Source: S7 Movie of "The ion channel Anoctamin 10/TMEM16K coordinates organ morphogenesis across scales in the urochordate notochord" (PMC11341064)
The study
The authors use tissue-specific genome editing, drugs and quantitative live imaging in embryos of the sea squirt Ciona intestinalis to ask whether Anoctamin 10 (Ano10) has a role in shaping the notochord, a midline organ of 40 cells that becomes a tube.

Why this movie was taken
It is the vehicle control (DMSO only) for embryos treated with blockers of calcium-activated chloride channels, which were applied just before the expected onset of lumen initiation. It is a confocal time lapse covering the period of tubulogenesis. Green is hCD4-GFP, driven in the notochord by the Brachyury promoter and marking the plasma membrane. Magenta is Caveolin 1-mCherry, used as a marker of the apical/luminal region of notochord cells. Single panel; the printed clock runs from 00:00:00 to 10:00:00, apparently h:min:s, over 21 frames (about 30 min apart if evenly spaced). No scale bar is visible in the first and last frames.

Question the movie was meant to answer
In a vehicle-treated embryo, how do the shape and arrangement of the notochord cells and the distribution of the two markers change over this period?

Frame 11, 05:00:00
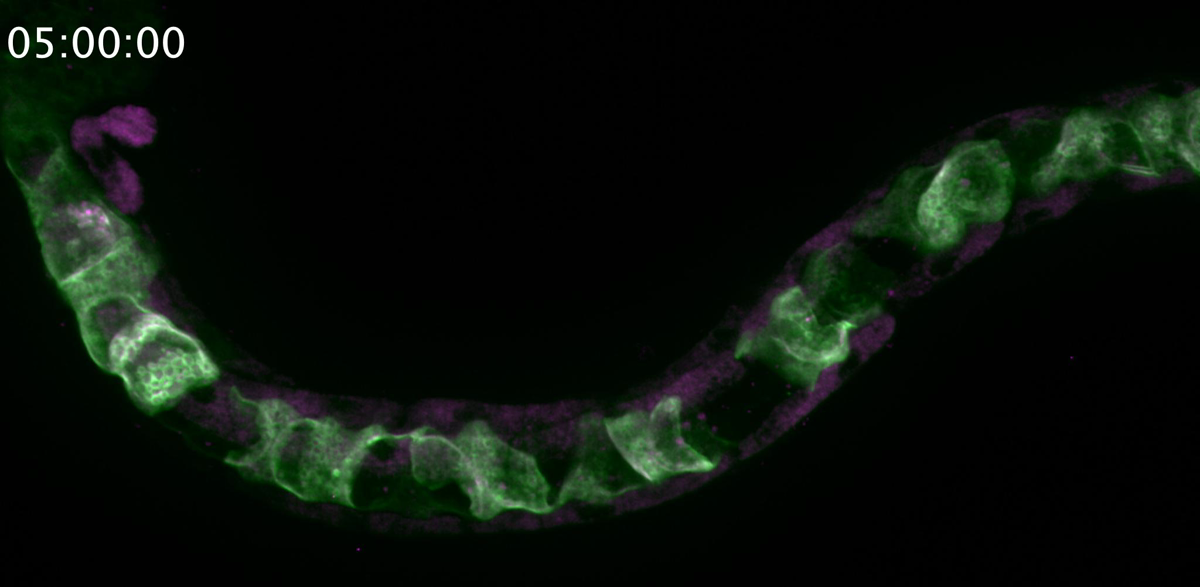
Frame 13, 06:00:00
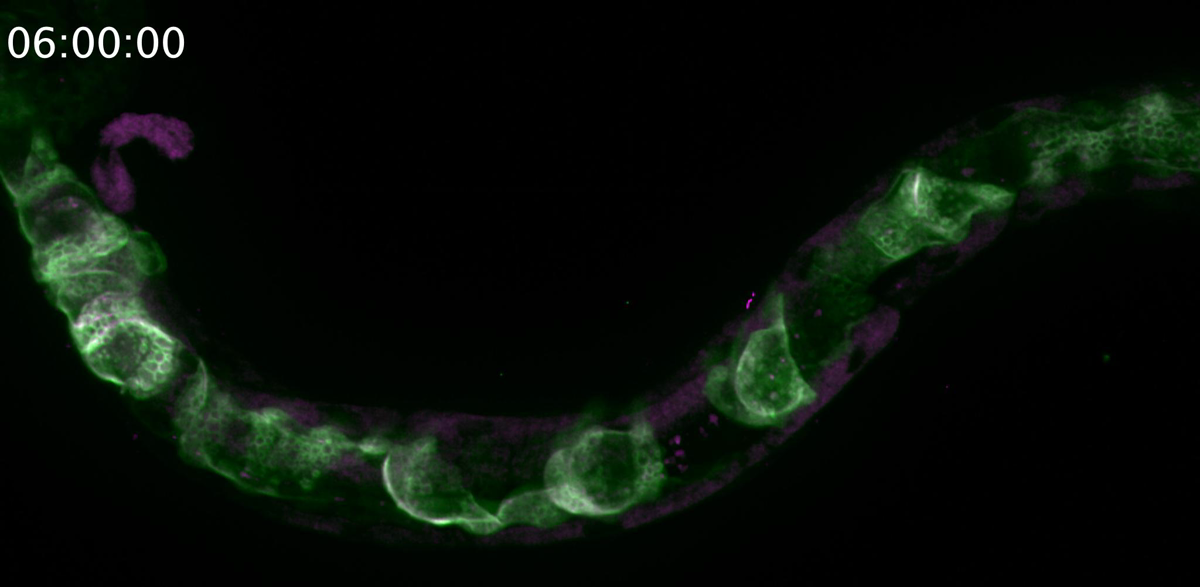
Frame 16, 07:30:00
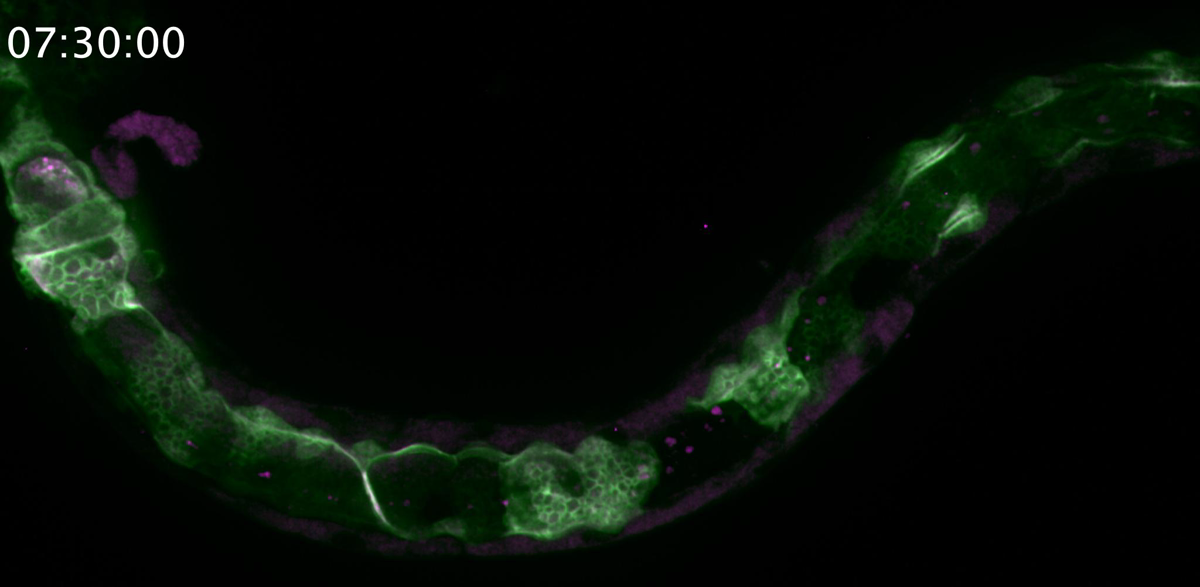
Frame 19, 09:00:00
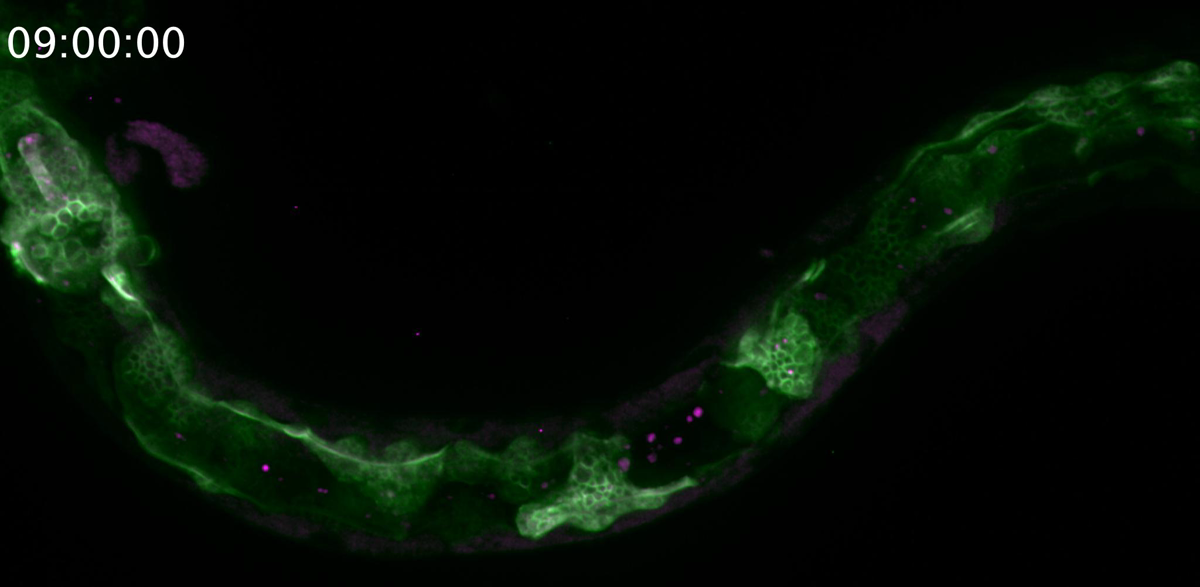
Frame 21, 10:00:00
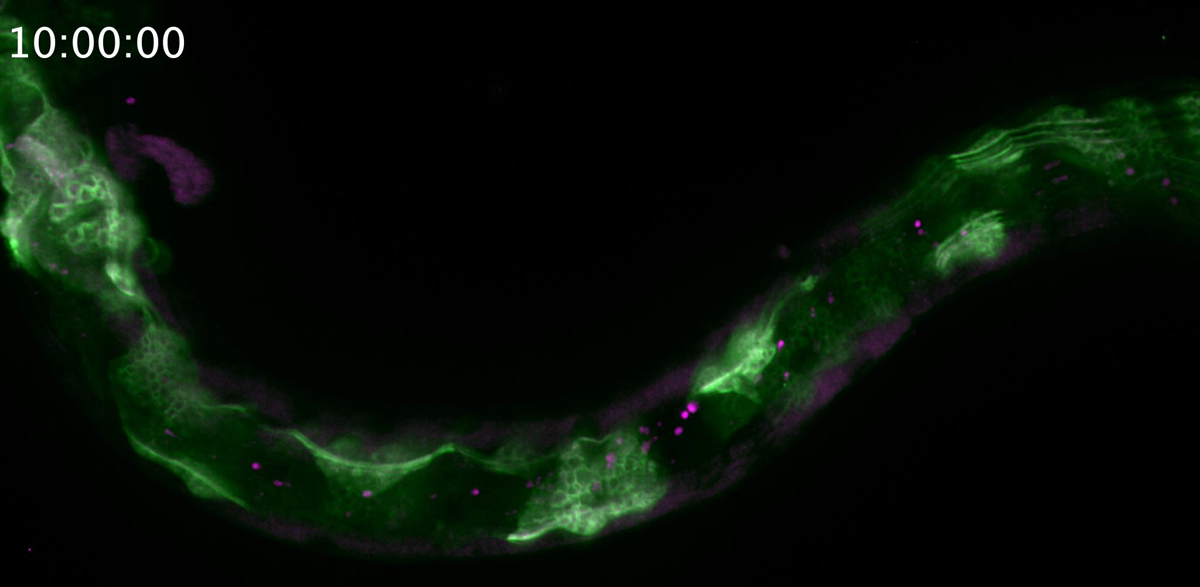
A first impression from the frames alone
A rounded compartment becomes a straight Caveolin-rich axial rod within one frame interval. Seen: a broad dome with Caveolin puncta on its headward cap at 07:30 is replaced by 08:00 by a narrow axial rod carrying both markers. The rod lengthens or becomes clearer by 08:30 and blurs by 10:00. Inference: a lumen pocket may have drained and collapsed, bringing its apical walls together, or apical membrane may have invaginated into a channel through the cell. Either route differs from the drum-to-sheet flattening seen farther along the tail. A rotating cell that turns a Caveolin-rich face edge-on is the main alternative.

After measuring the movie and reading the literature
Inner wall of a tube cell tilts lengthwise
In one sea squirt notochord cell, a rod that seems to replace a rounded pocket is best read as the same Caveolin-rich inner wall swinging lengthwise over about two hours, like the tilting by which neighbouring lumens join, although no depth images are available to prove it.

What could not be tested comes first. Only projections are published, so no reslice can show whether the rod is a sheet or a tube, and fluid loss was not measured. The account below concerns one cell in one embryo.

In the Ciona notochord, lumens indent both ends of each cell; the cells then tilt, crawl along the sheath and let neighbouring lumens join. The first reader saw a Caveolin-capped pocket 'replaced' by an axial rod between 07:30 and 08:00 and proposed drainage or invagination.

The rod is real: both channels, five of five frames. The sudden replacement is mostly not. A threshold-free bar filter gives the Caveolin band 95 degrees at 06:30, 66 at 07:00, 57 at 07:30, 41 at 08:00, 36 at 08:30 and 24 at 09:00, with green agreeing within about 5 degrees from 07:30 to 09:00. The tissue axis holds at 31-35 degrees. At 07:30-08:00 the band changes little in width (22 to 21 px) or length (66 to 73 px). Some measurements oppose this. With strict thresholds, which pick the bright puncta, the angle jumps by 45 degrees or more in that step. The 06:30 green angle disagrees, the 07:00 red angle is loose, and Caveolin excess doubles between 06:30 and 07:30.

The same filter finds a similar swing in two selected control cells. One S1 cell goes from transverse to axial in an hour, in both channels; one S3 band goes from transverse to oblique in red, but green disagrees at two frames. Three bands in the CRISPR and NS3728 movies show no sustained swing, although the NS3728 red readings scatter. A mid-tail septum in this embryo turned away from axial over the frames measured, so I no longer count it as support.

The paper names lumen tilting, marks it in Fig 3 and plots it in S6J. S6A shows this very rod, outside its analysed box and without comment. I therefore read the rod as a tilting apical face or septum (about 65%). Seen: a band that turns. Inferred: that cap and rod are one membrane. Untested: what turns it.

The remaining oddity is that the band becomes almost exactly axial, beyond every tilt plotted in S6J (maximum about 55 degrees in controls, 69 in CRISPR), though that plot measures lumen axes in transmitted light. It is also straight and faintly two-rimmed. A channel through the cell stays possible (13-15%), as does simple cell rotation (10%). The interest is low: this is probably one more instance of a described step.

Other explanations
1) Narrow apical channel or invagination through the cell, about 15%. For: parallel edges; shallow two-rimmed profile in f17-18; near-exact axial lie; tailward end meets the next bubble-lined boundary. Against: the band is already turning at f15-16; no clear dark lumen in it. 2) Rigid cell rotation bringing a face edge-on, about 10%. For: would give the same angles and unchanged size. Against: nothing decisive; needs z. 3) Pocket drained and walls collapsed, about 7%. For: the broad dark dome is no longer seen after f16; strict-threshold angle jump. Against: no jump in band width (22 to 21 px), dark spaces beside the band at f17-18 by eye. My dark-area measure missed the visible dome at f10-13, so drainage is untested rather than refuted. 4) Focus, drift or display artefact, about 3%. Against: both channels, five frames, steady tissue axis.

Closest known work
Nearest: PMC11341064 (source, opened). Same: markers, stage, tilting and connection of lumens, tilt angles in many cells. Left as new: only an unannotated head-end example with a near-axial band, n = 1. PMC7661463 (review, opened by keyword): two apical domains per cell merge as cells migrate bidirectionally and flatten; no axial Caveolin rod in the passages read. PMC13042197 (opened by keyword; Ciona preprint): membrane transport to the lumen; passages read do not describe an axial rod. PMC10007804 (opened by keyword): no hit beyond references. PMC5931541 and PMC4610218 (search abstracts only, not opened): seamless tubes in worm and transcellular hollowing in zebrafish vessels, the nearest kind for the channel reading.

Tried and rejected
Dark-area count for drainage: missed the visible dome at f10-13. Ratio threshold: merged the whole cell at f18. S7 mid-tail septum, first used as a parallel case: withdrawn, since it turned away from axial over f14-16 before an axial wall was seen at f17. Percentile segmentation on controls was noisy and was replaced by the bar filter. Sizes in micrometres not given because the S6A crop is uncertain.

